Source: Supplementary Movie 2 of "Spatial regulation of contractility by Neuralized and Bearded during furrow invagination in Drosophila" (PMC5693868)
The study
The authors film early Drosophila embryos at gastrulation and change the activity of Neuralized (Neur), an E3 ubiquitin ligase, or of the Bearded (Brd) family of small proteins, known inhibitors of Neur, to test what they do in ventral (mesoderm) cells and in the ectoderm.

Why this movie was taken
It compares a wild-type embryo (left) with an embryo over-expressing two Brd-family proteins, mα and Tom, from a maternal Gal4 driver (right, labelled mat>malpha+Tom). Top: MyoII-GFP (myosin II) alone, in grey. Bottom: MyoII-GFP in green with the membrane marker Gap43-Cherry in red. Spinning-disk imaging of the ventral side; anterior is probably up, as in the matching figure. The printed clock is in minutes, from -10 to 59.4, about 12 s per frame; t=0 is the onset of apical constriction in individual cells. The left panels are black in the last frame, probably because that recording is shorter. No scale bar is given; whether frames are projections is unsure.

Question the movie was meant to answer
Do myosin II level and distribution, and the shape of ventral cells over time, differ between the two embryos, and if so how?

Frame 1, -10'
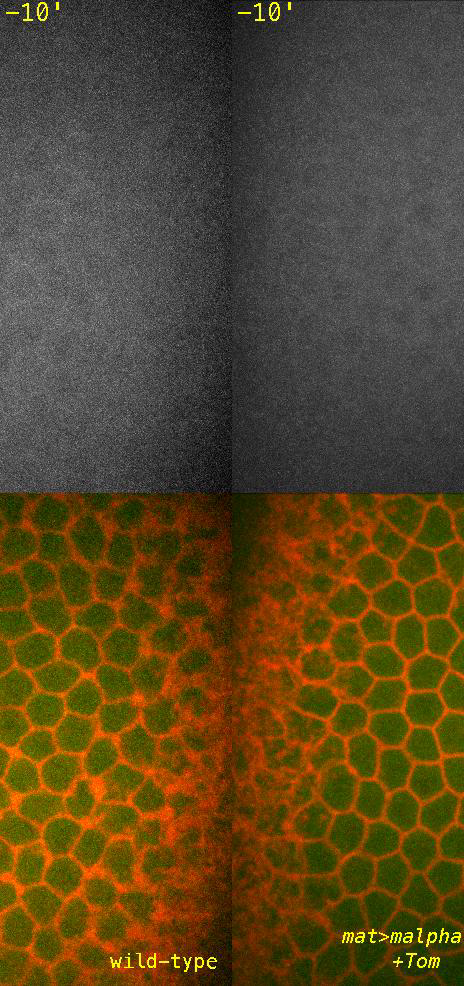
The ventral epithelium of both embryos is still at rest, a sheet of prospective mesoderm cells probably finishing cellularization. From other work, Twist and Snail prime these cells to constrict: secreted Fog and G-protein signalling activate RhoGEF2, Rho1 and Rok, and myosin II then gathers in pulses on the medial apical cortex. Pulling on actin anchored to adherens junctions, it shrinks the apices until the mesoderm folds inward. Snail also represses Brd-family genes ventrally, which should free Neur to act there, while Brd proteins hold it inactive in the ectoderm. Maternally driven mα and Tom should restore that inhibition in the mesoderm, so the experiment asks whether Neur activity helps myosin II drive constriction.

Ten minutes before constriction, neither embryo has assembled visible apical myosin: MyoII-GFP is diffuse through the cell interiors, with no medial patches or junctional cables. Gap43-Cherry outlines broad, polygonal to rounded cells with no constricting band. Toward one flank of each embryo the outlines break into mottled membrane, probably where the curved surface is cut closer to its ruffled apical face. Wild-type borders look thicker and cells rounder, but a different focal depth or slight difference in stage could explain that, so I read no genotype effect yet.

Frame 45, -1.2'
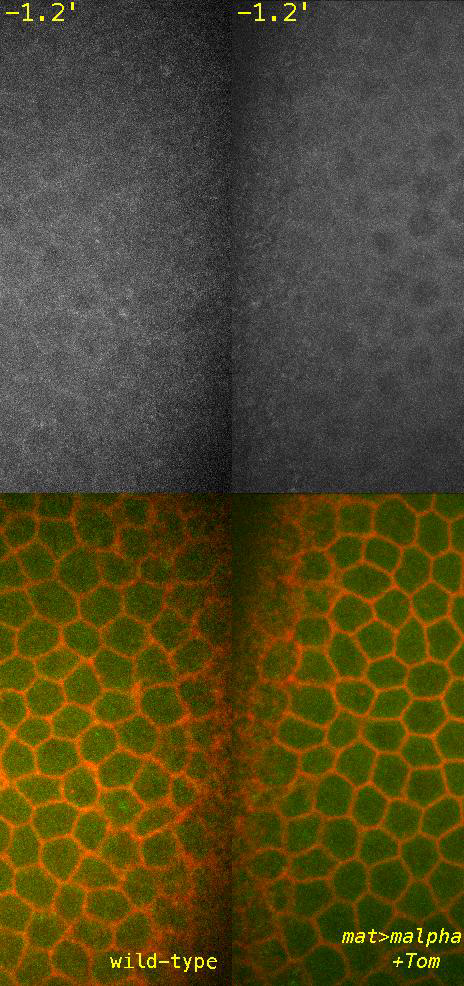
The wild-type mesoderm is smoothing its apical surface and is only beginning to recruit myosin II, still without constricting. Over about nine minutes its thick, ruffled Gap43-Cherry borders thin into straighter polygonal outlines, and clear outlines spread into the mottled flank. Ventral apices are known to flatten just before constriction, while excess surface membrane is used up as cellularization ends; a small focal shift could add to the effect. This weakens any reading of the earlier thick borders as a genotype difference.

Faint MyoII-GFP specks appear in the last few minutes, and by -1.2' one wild-type cell carries a weak medial patch, probably an early actomyosin pulse. Apices have not shrunk: median outlined area is the same in both embryos and the same as nine minutes earlier. The mα+Tom embryo also shows a few specks toward its mottled flank, while cells farthest from that flank show dark round areas, probably nuclei excluding MyoII-GFP. The plane may cut those cells below the apical cortex, so the apparent lack of medial myosin there is not yet evidence of a Brd effect.

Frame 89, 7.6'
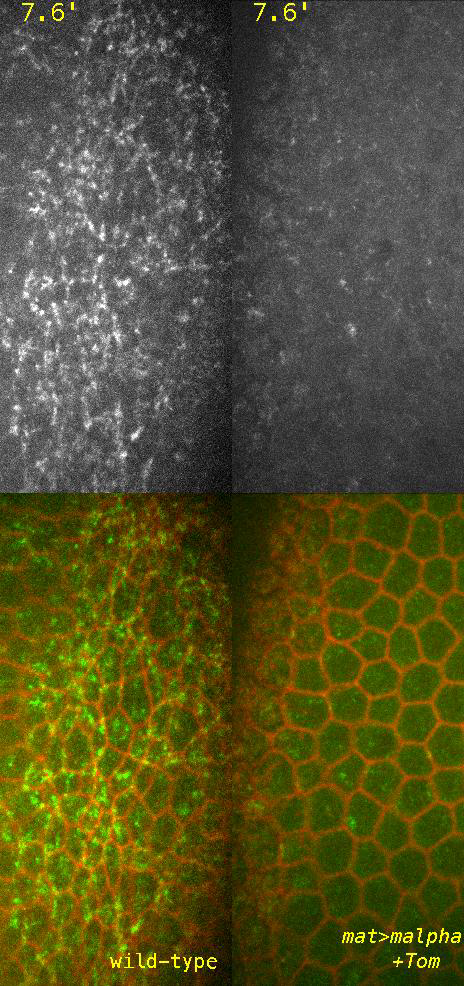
The wild-type mesoderm has switched from isolated myosin pulses to tissue-wide apical constriction. MyoII-GFP first gathers in medial patches in scattered cells around 0-2'. It spreads to most ventral cells by 4.6', then intensifies steeply. By 7.6' many apices are small and crowded, and the patches are joined into a partly continuous, supracellular-looking meshwork. Apices narrow mainly across the embryo, and some are left elongated along the probable anterior-posterior axis. In other work, this anisotropy arises because the long mesodermal band resists shortening along its length. A few apices stay large beside shrunken neighbours, probably because their own contraction lags.

The mα+Tom cells keep broad, regular outlines, with only weak specks and a few medial patches by 7.6'. Myosin recruitment is therefore not abolished but much weaker or delayed, as expected if Brd proteins block Neur. A deeper focal plane could hide some cortical myosin, but the lack of crowding or distortion supports a real contractile deficit. Whether it is delay or lasting failure remains open.

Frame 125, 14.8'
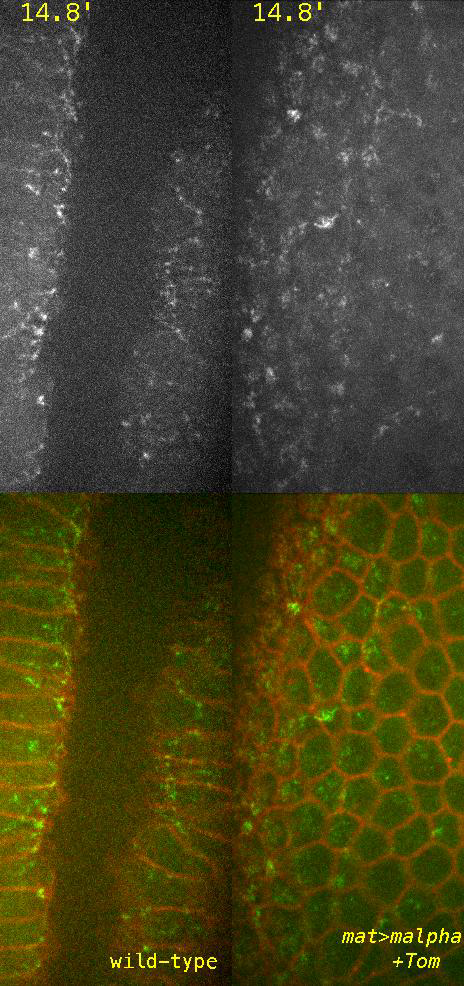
The wild-type mesoderm goes from constricting to folding inward. Its myosin meshwork is strongest around 8.8-10', when the apices collapse into narrow slits and the flanking cells are stretched toward the midline. The probable posterior end of the constricted band drops from view first, from about 10'; by 11.2' sinking has spread along the band, one side ahead of the other, and by 12.4' a furrow separates the two flanks. The bright MyoII-GFP fades from the furrow margin by 14.8', most likely because those apices have left the focal plane rather than shed their myosin. The elongated cells left at the lips carry only scattered patches and are probably lateral mesoderm or adjacent ectoderm being pulled in.

The mα+Tom cells slowly gain medial myosin patches from about 9', and by 14.8' a few are bright or linked across neighbours. The patches now cover as much of the field as wild-type patches did at about 3', a lag of some 11 minutes. Small apices sit beside large, rounded ones although the median apex has hardly shrunk, so some cells contract while others yield, without a coherent band or furrow. The sheet has only begun to shift toward the mottled flank. This favours delayed, weak and uncoordinated contractility over complete failure, consistent with Neur activity boosting myosin recruitment.

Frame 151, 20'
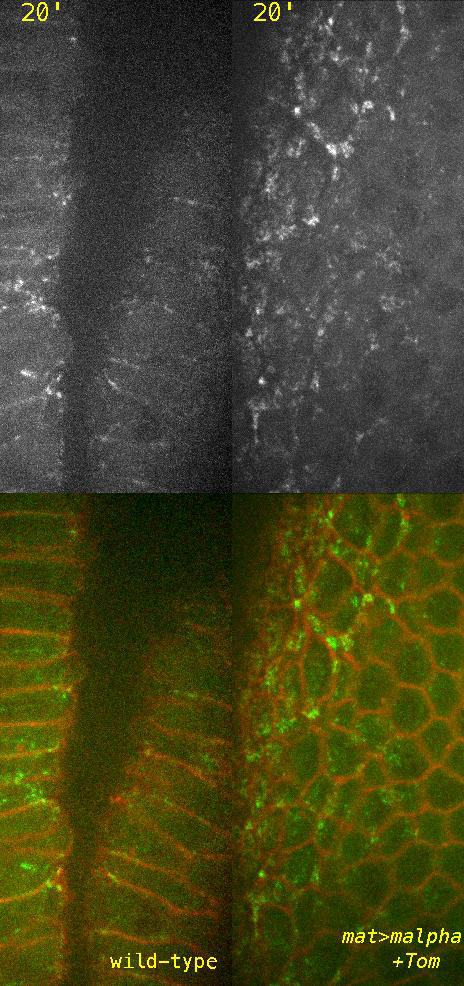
The wild-type embryo is now closing its furrow over the internalised mesoderm. Toward the probable posterior the lips come within about half a cell diameter, but they stay well apart anteriorly. Both flanks move in, one two to three times as far as the other, and both also slide just over one cell diameter toward the probable anterior, either tissue flow or embryo drift. Lip cells, likely ectodermal or near the mesoderm boundary, are long and aimed at the midline, with only sparse, flickering MyoII-GFP. Closure is therefore probably not powered by strong contraction at the lips. Pull from the sunken mesoderm and push from the lateral ectoderm, which is under compression in other work [PMC9081377], are likelier, though neither is visible here.

The mα+Tom cells keep building myosin without folding. Patches brighten and link across several cells near the mottled flank, where apices become distorted and crowded, while cells farther away stay broad and carry little myosin. Those distant cells nevertheless move toward the flank by nearly half a cell diameter, about three times as far as cells beside it. The weak contractile zone is thus already drawing in and compressing the whole visible sheet, not just its nearest neighbours. It lies nearer the flank than the field's middle, partly cut off by curvature. Myosin is delayed but not blocked, and its late network still fails to make a visible furrow.

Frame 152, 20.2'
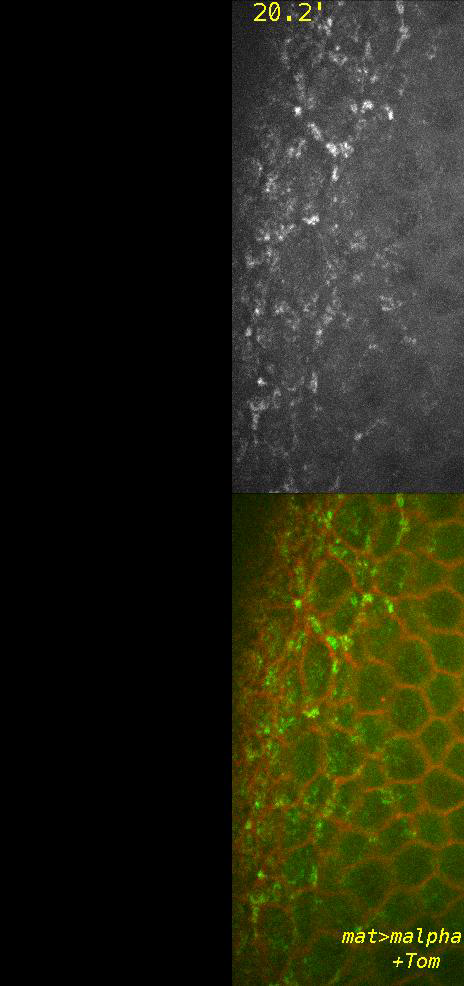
The mα+Tom mesoderm does not measurably change over these 12 seconds. The brightest MyoII-GFP patches, including those linked across neighbouring cells near the mottled flank, stay in place with only small changes in shape and brightness, and the Gap43-Cherry outlines neither shrink nor fold. In other wild-type embryos, myosin pulses in a mesoderm cell recur about every 85 s before constriction and faster once it starts [PMC4445457], so this interval is too short to tell stable clusters from ones still rising or fading.

The wild-type recording stops here, so its disappearance says nothing about the tissue. Its last view was of a furrow still partly open over internalised mesoderm, at a time when the mα+Tom cells had patchy myosin and no visible furrow. From here the mα+Tom embryo can be judged only against its own past and that endpoint. The open question is whether its late myosin network eventually becomes coherent enough to fold the tissue.

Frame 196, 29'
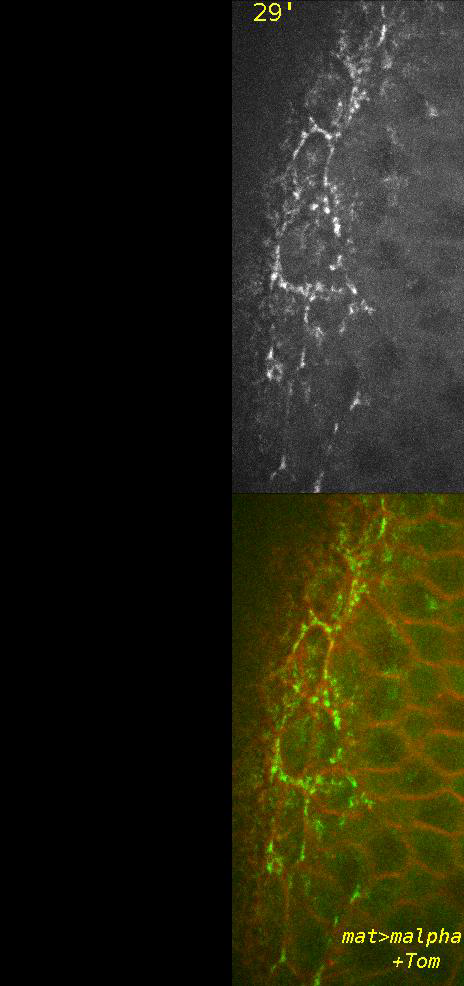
The mα+Tom mesoderm is drawing its scattered myosin into a narrower, linked contractile zone, but it still shows no clear furrow. From about 23', MyoII-GFP patches align into strands that increasingly run along the probable anterior-posterior axis. By 27.6-29' these form bright arcs around a few large, elongated apices, while myosin becomes sparse in cells farther from the flank. Some strands may be junctional cables; others are probably the collapsed apices of constricted cells squeezed between larger neighbours.

Force now reaches across the tissue: the formerly regular neighbouring cells lengthen toward the zone, much as wild-type flanking cells did around 9-10'. This supports the contractile centre lying near the flank. The large apices inside it persist, so contraction remains uneven, consistent with inhibited Neur leaving some cells too weak to resist their neighbours. The flank's myosin-bearing edge also recedes and darkens, perhaps through early sinking, though curvature or drift could explain this.

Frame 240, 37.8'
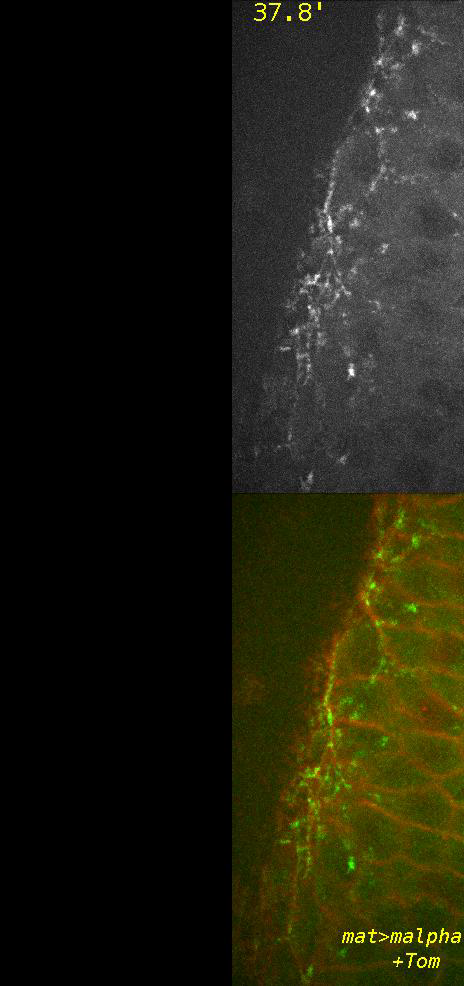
The mα+Tom mesoderm is probably folding inward, about 20 minutes later than wild type. The large apices inside the contractile zone narrow in sequence: the more anterior ones are slit-like by about 32', the one behind by about 34.8'. Their MyoII-GFP arcs merge into one line along the probable anterior-posterior axis. That line then shifts toward the flanking cells, thins and breaks up by 36.4-37.8', while a tangle of myosin and narrow apices remains farther posterior. The large apices were therefore slow rather than permanently unable to narrow, though flanking pressure or loss from the focal plane may contribute.

Beyond the line only dim, mottled membrane remains, and the flanking cells stretch across the embryo toward it with scattered myosin patches, resembling wild-type furrow lips around 12-15'. The edge retreats by about one cell diameter, most at the anterior end, while the flanking cells move the opposite way, toward it. Surface is thus disappearing at the edge, which simple rolling of the embryo would not do. The opposite lip is not visible, but it would fall on the curved side already out of focus, and a second mα+Tom embryo from the same study, seen from a wider angle, closes a two-lipped furrow with a similar delay. Inhibiting Neur thus seems to delay and disorganise contraction without abolishing it.

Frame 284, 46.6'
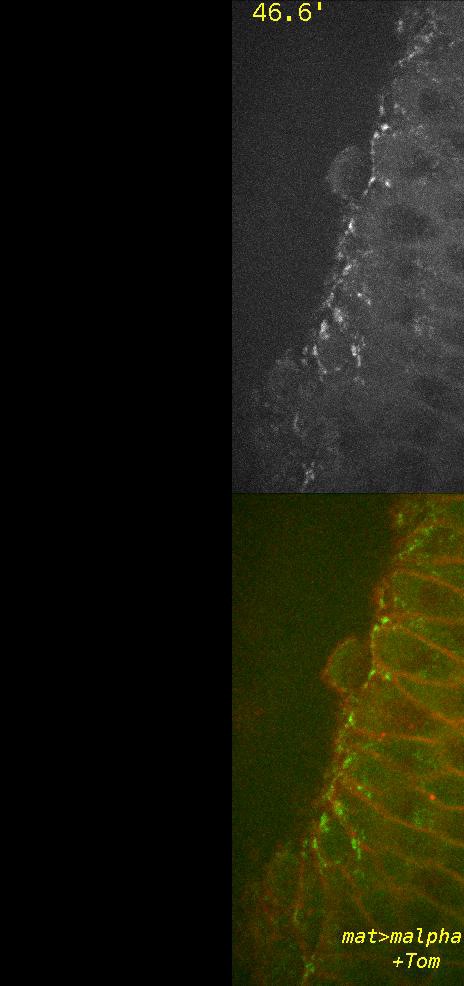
The mα+Tom mesoderm is probably still being taken in at the margin, while one large cell stays outside it and rounds up. Flanking cells keep moving toward the edge as the edge itself retreats, so surface continues to be lost there. The tangle of MyoII-GFP condenses and dims, mostly after about 42', into a punctate line at the ends of long neighbouring cells. This probably shows the last constricted apices turning side-on and sinking at a furrow lip, so fading myosin need not mean disassembly.

The large cell at the margin began with MyoII-GFP along its outer and inner borders. Its outer border loses myosin from about 41', while the inner contacts keep a bright line; it then rounds and by 46.6' protrudes as a dome because its neighbours retreat past it. Myosin-poor rounded cells also bulge from the furrow lip of a wild-type embryo from the same study at this age, so doming need not reflect Neur inhibition. The cell may be a mesectoderm cell rounding for division, since these midline cells divide early [PMC11165716], or a mesoderm cell squeezed out; neither division nor detachment is visible. A second, fainter rounded profile appears farther posterior. The opposite lip remains unseen, so orderly invagination, as in wild type, is not demonstrated.

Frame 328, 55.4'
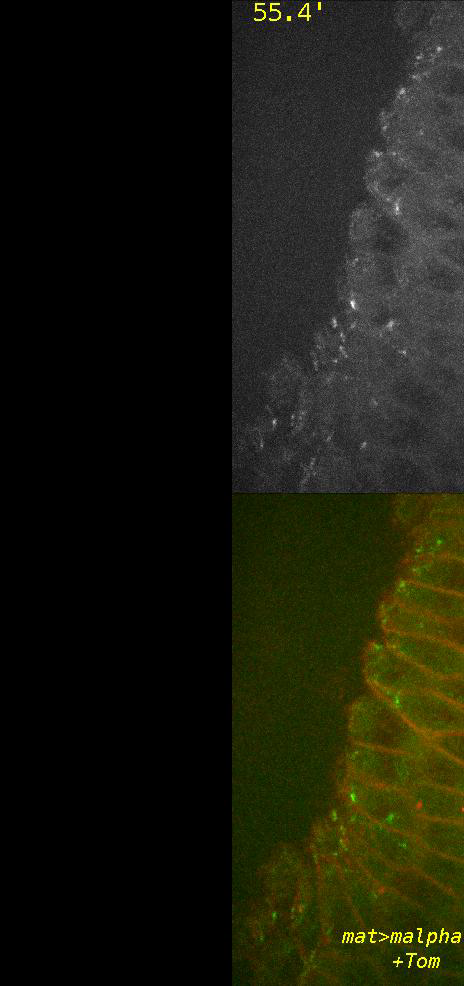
The mα+Tom margin is losing its myosin line and becoming a scalloped lip. The MyoII-GFP line breaks up first next to the domed cell, by about 50', while the posterior cluster, cupped around a second rounded cell, stays bright until about 52.4' and then fades to scattered specks. The diffuse MyoII-GFP in the flanking cells stays about as bright as before, so bleaching does not explain the loss; the apices may have sunk from view or disassembled their myosin, and a slightly deeper cut could contribute. As the line goes, the marginal cells bulge outward, although their bodies stay long and continue to move slowly toward the edge.

A wild-type furrow lip from the same study passes through the same stages, with the bright line lost by about 22-28' and bulging lip cells from about 28-36'. The change here is therefore more likely a late version of normal lip behaviour, as the contractile mesoderm is withdrawn and lip cells relax or round for division, than a collapse caused by Neur inhibition. Reduced apical tension would fit the bulging, but it was not measured.

The domed cell shrinks to a mottled cap by 49.6' and is almost gone by 54', as if sliding out of the plane. Whether it detached or slipped beneath the lip cannot be told.

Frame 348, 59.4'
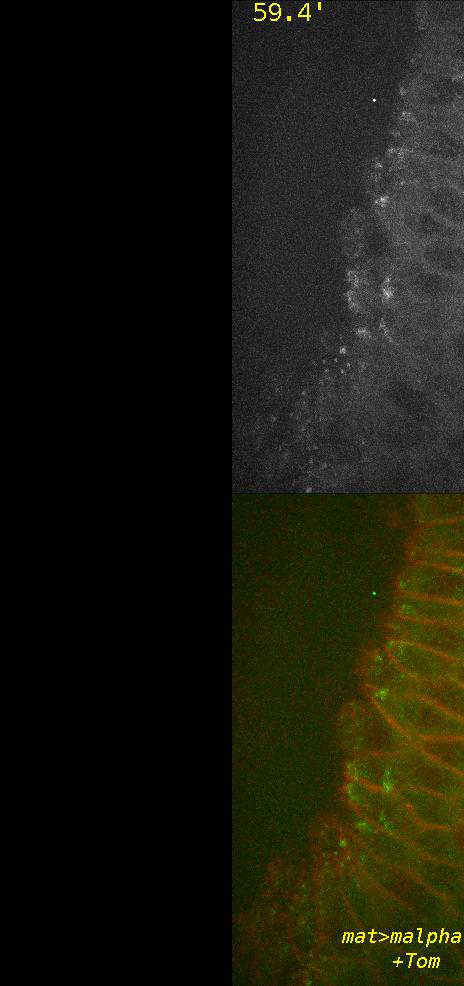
The mα+Tom cells can still gather myosin II almost an hour after constriction began, but only locally. At the anterior end of the margin a MyoII-GFP cluster brightens from about 56.2', peaks around 57-58' and fades by about 58.6'. Farther back, two neighbouring marginal cells build clusters along their outer borders and at an inner patch near their shared boundary. The inner patch appears by about 56.4', brightens from 57.4' and, with flicker, is strongest near 59'. Pulses of a few minutes fit local, renewable contractility, though a shifting oblique cut through the apices could reveal or hide some of it.

Just anterior to the two-cell clusters, a myosin-poor cell swells from a blunt end into a rounded, mottled dome. It resembles the domed lip cells of wild type at this age, so it is probably a lip cell rounding up, perhaps for division, although squeezing by its contracting neighbours is possible. More posterior cells keep only specks.

Overall, excess Brd proteins leave myosin recruitment possible but late, patchy and poorly coordinated, supporting a role for Neur in timely, collective constriction. The mesoderm probably does fold in the end, since surface kept vanishing at the margin, but the opposite lip was never seen. One embryo per genotype limits that conclusion.

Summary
Ventral mesoderm cells fold inward when myosin II, pulling on junction-anchored actin, shrinks their apices together. From other work, Twist and Snail drive this through Fog and Rho1 signalling, and Snail represses Brd genes, which should free Neur [PMC7054018].

At -10' neither embryo had apical myosin. Wild-type cells began with scattered medial patches around 0-2', which spread to most ventral cells by 4.6' and formed a meshwork strongest around 8.8-10'. The apices collapsed, the band sank from about 10', probable posterior end first, and a furrow separated stretched flanking cells by 12.4-14.8'. It was still partly open at 20', when that recording ended.

The mα+Tom cells had only specks and a few patches at 7.6', then gained patches from about 9'. These linked by 20', while the whole visible sheet began moving toward them, and aligned into strands by 29' as neighbouring cells lengthened. The resulting line left the surface view or broke up from about 36'. The margin retreated while flanking cells moved toward it, so surface was probably folding in there, though the opposite lip was never visible. The margin lost its myosin line and became scalloped by about 55', with local clusters returning by 59.4'.

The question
Yes, the embryos differ, and the movie answers partly. Wild-type myosin rises quickly in most ventral cells and joins across the tissue as apices shrink, with median apical area down by about two thirds at 7.6', giving a furrow by 14.8'. At 7.6' mα+Tom apices have not shrunk and myosin is weak; their patches reach a given coverage about 11 minutes late and peak at 7-8% of the field around 22-27', against about 18% in wild type at 9.2'. At 14.8' small apices sit beside large, rounded ones, and at 20' linked patches still have not made a furrow. Excess Brd proteins therefore appear to delay, weaken and disorganise contraction without abolishing it, consistent with Neur inhibition.

The early contrast is clear. The final outcome is less so: delayed folding is likely, and a second mα+Tom embryo in the same study does fold late, but here only one side is seen. Wild type stops at 20', the two fields are not centred alike and display scaling is unknown, Neur activity was not observed, and each genotype has one embryo.

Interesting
1. Late mα+Tom myosin aligned along the probable anterior-posterior axis and neighbours stretched toward it (23-36'). In wild-type furrows the shape of the contracting band orients myosin and tension along its length [PMC5440693]; tissue tension may do so even when recruitment is weak, or Neur inhibition may be incomplete. Confidence is moderate that alignment is real, low on cause. Laser cuts at matched stages, and *neur* mutants imaged the same way, would test this.

2. Myosin-poor cells rounded into domes at the mα+Tom margin (46.6', 59.4'), as lip cells also do in a wild-type embryo of the same study at about 36-58'. Doming is therefore probably normal, perhaps mesectoderm cells rounding for their early division, and its timing may follow developmental age even when folding is late. Confidence is high for rounding, moderate that it is not caused by excess Brd proteins, low for mitosis. A histone marker and a mesectoderm marker in both genotypes would test this.

3. Wild-type lips kept approaching by 20', one flank moving two to three times as far as the other, with sparse, flickering myosin. Closure may be driven by mesoderm pull or ectoderm push; asymmetry could reflect embryo tilt. Confidence is moderate for sparse myosin in this plane, low for mechanism. Light-sheet imaging with local optogenetic Rho1 inhibition in mesoderm or ectoderm would test it.

